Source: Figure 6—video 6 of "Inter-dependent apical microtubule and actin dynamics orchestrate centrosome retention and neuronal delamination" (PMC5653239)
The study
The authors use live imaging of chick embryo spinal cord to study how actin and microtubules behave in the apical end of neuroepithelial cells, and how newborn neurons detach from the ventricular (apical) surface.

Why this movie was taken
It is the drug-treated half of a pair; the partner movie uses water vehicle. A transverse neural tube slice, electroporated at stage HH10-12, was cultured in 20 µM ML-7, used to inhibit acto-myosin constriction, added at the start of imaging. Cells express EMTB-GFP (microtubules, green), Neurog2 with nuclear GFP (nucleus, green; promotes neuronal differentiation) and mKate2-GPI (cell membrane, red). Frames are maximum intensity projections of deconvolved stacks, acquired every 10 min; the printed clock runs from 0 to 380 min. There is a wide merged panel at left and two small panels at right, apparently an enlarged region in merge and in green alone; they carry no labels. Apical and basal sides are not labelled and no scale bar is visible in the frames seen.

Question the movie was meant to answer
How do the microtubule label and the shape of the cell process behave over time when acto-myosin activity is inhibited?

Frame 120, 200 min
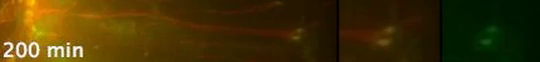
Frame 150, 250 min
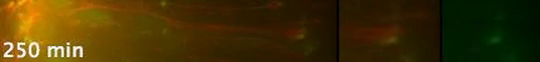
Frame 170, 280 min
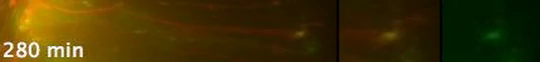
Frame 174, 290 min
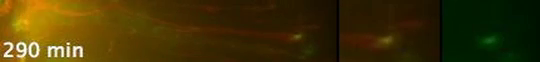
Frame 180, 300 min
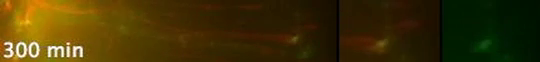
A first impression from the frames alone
A neighbouring process may withdraw toward the cell bodies in ML-7 while the followed endfoot stays in place. Seen: a second process enters the field with a small bright end. At about 170-180 min this end lies only slightly short of the followed endfoot. It stays near there to about 260-270 min, then appears progressively closer to the cell-body side at 290-310, 330, 340, 360 and 370 min. By 370 min it has fallen back by roughly a fifth to a quarter of the followed process's length, while the followed tip and the crowded tissue move much less. The notes do not describe this process. Inference: it may be an apical process retracting with ML-7 present. It could have detached before the drug took effect, detached through residual or MLCK-independent myosin activity, or never been attached. If real, it shows that retraction along the shaft can proceed when the abscission step is thought to be impaired, and it provides a contrast within the same slice. The main caution is that the process lies at the crop edge and may simply leave the plane or the crop from its tip inward.

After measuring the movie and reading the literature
A neighbouring nerve-cell process withdraws despite ML-7
In a chick spinal cord slice given the myosin-pathway drug ML-7, one unmentioned neighbouring cell process pulled back about 13 µm while the followed cell stayed in place; the paper already counts a minority of cells that still detach under this drug.

Newborn neurons in the chick spinal cord leave the ventricular surface by pinching off their apical tip and then pulling the process back. The source paper blocks actomyosin constriction with ML-7 and shows here an endfoot that stays attached. The first reader saw a second process, at the strip's upper edge, that seemed to withdraw.

First, what could not be tested. Abscission of this process, its path in depth and the drug's action in that cell cannot be checked in a cropped projection. No shed particle was found, the tip was already about 3 µm short of the followed endfoot at 190 min, and before about 150 min it is outside the crop.

The withdrawal itself is seen. The tip holds at 279-283 px from 190 to 270 min and then moves basally to 217 px by 370 min, while the followed endfoot drifts about 10 px. A hands-free tracker gives the same path and slope, -0.71 px/min. With the scale bar of Fig 6D this is about 13 µm at about 0.14 µm/min. At 300-320 min the retreating tip lies inside the strip with only noise beyond it, so it is not simply sliding out of the crop; after 330 min that is less secure.

The tip's EMTB-GFP falls relative to membrane as movement begins (0.72-0.88, then 0.25-0.66), and the followed endfoot shows no such fall. That resembles the untreated sequence in Fig 4C. Against this, the tip's membrane signal also falls by about a quarter, so some focus or edge loss is possible.

One of three followable processes in this field withdraws, and none of two in the other ML-7 movie, where both drift together: 1 of 5. All three undrugged movies show withdrawal, one cell each. Speed is of the same order as one H2O cell.

The paper largely accounts for the case. It reports that 19/25 ML-7 cells failed to constrict and that 5/31 delaminated in a parallel experiment, and Fig 6D contains this process, unmarked. I read it as a detached process withdrawing in the ordinary way (0.7), possibly detached before the drug acted. That withdrawal can be separated from MLCK-dependent detachment is untested and rests on one cell (0.1). Papers opened beyond the source returned no passage on withdrawal under ML-7; Das & Storey 2014 could not be opened. What is left as new is one worked example of an exception the paper only counts.

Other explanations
1) Leaves crop or focal plane tip-first: crop exit excluded for 280-320 min. Loss in z not excluded; membrane signal falls by about a quarter, but the tip stays compact and moves at a steady speed; 0.12. 2) Detached before the drug acted, paused, then withdrew: compatible with all pixels; a sub-case of the best explanation, perhaps a third to a half of it. It would remove any meaning for ML-7. 3) Different cells at successive times: two trackers give one continuous track, largest step 16 px; 0.03. 4) Tissue drift: followed endfoot moves about 10 px against 65 px; excluded as the main cause. 5) Dying or never-attached process: its shaft becomes beaded and faint late; 0.12. 6) Retraction driven without MLCK: not testable here.

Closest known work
Nearest: PMC5653239 (source, opened). Same drug, preparation and even the same field; it reports ML-7 exceptions as counts and EMTB-GFP loss from withdrawing processes in untreated cells. Left as new: one example of such a withdrawal in ML-7, with its track and EMTB-GFP fall. PMC7252506 (opened by word search): apical process retraction after abscission in untreated chick neurons; no ML-7 or blebbistatin passage returned. PMC5945229 (opened by word search): apical endfoot withdrawal and actomyosin-based apical constriction in chick; no ML-7 or blebbistatin passage returned. PMC7892903 (review, opened): myosin II activation is not sufficient for detachment; later withdrawal not separated in the passages read. PMC8995095 (opened): withdrawal of lateral protrusions, a different event. Das & Storey 2014 (PMC4066580) could not be opened and may hold ML-7 or blebbistatin cases.

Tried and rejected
Shed particle at the vacated site: none (red 4.2 or less after 290 min). The vehicle particle was picked up by a similar peak measure (35-57), but in a brighter movie and with the surface inside the crop, so this absence is weak evidence. First tip finder jumped at 100-140 and 300 min; replaced by a hand-seeded track and then a hands-free one that agrees. Fig8-video3 tip finder misses once (150 min). A faint red blob low in the strip moves 289 to 240 px at 260-340 min (-0.61 px/min); it may be a swelling or a second withdrawing tip, and is not counted. Against the paper's flat group mean: the followed endfoot's peak green rises from about 15 (40 min) to 40-59 (80-150 min); focus and scaling not controlled, no claim made.

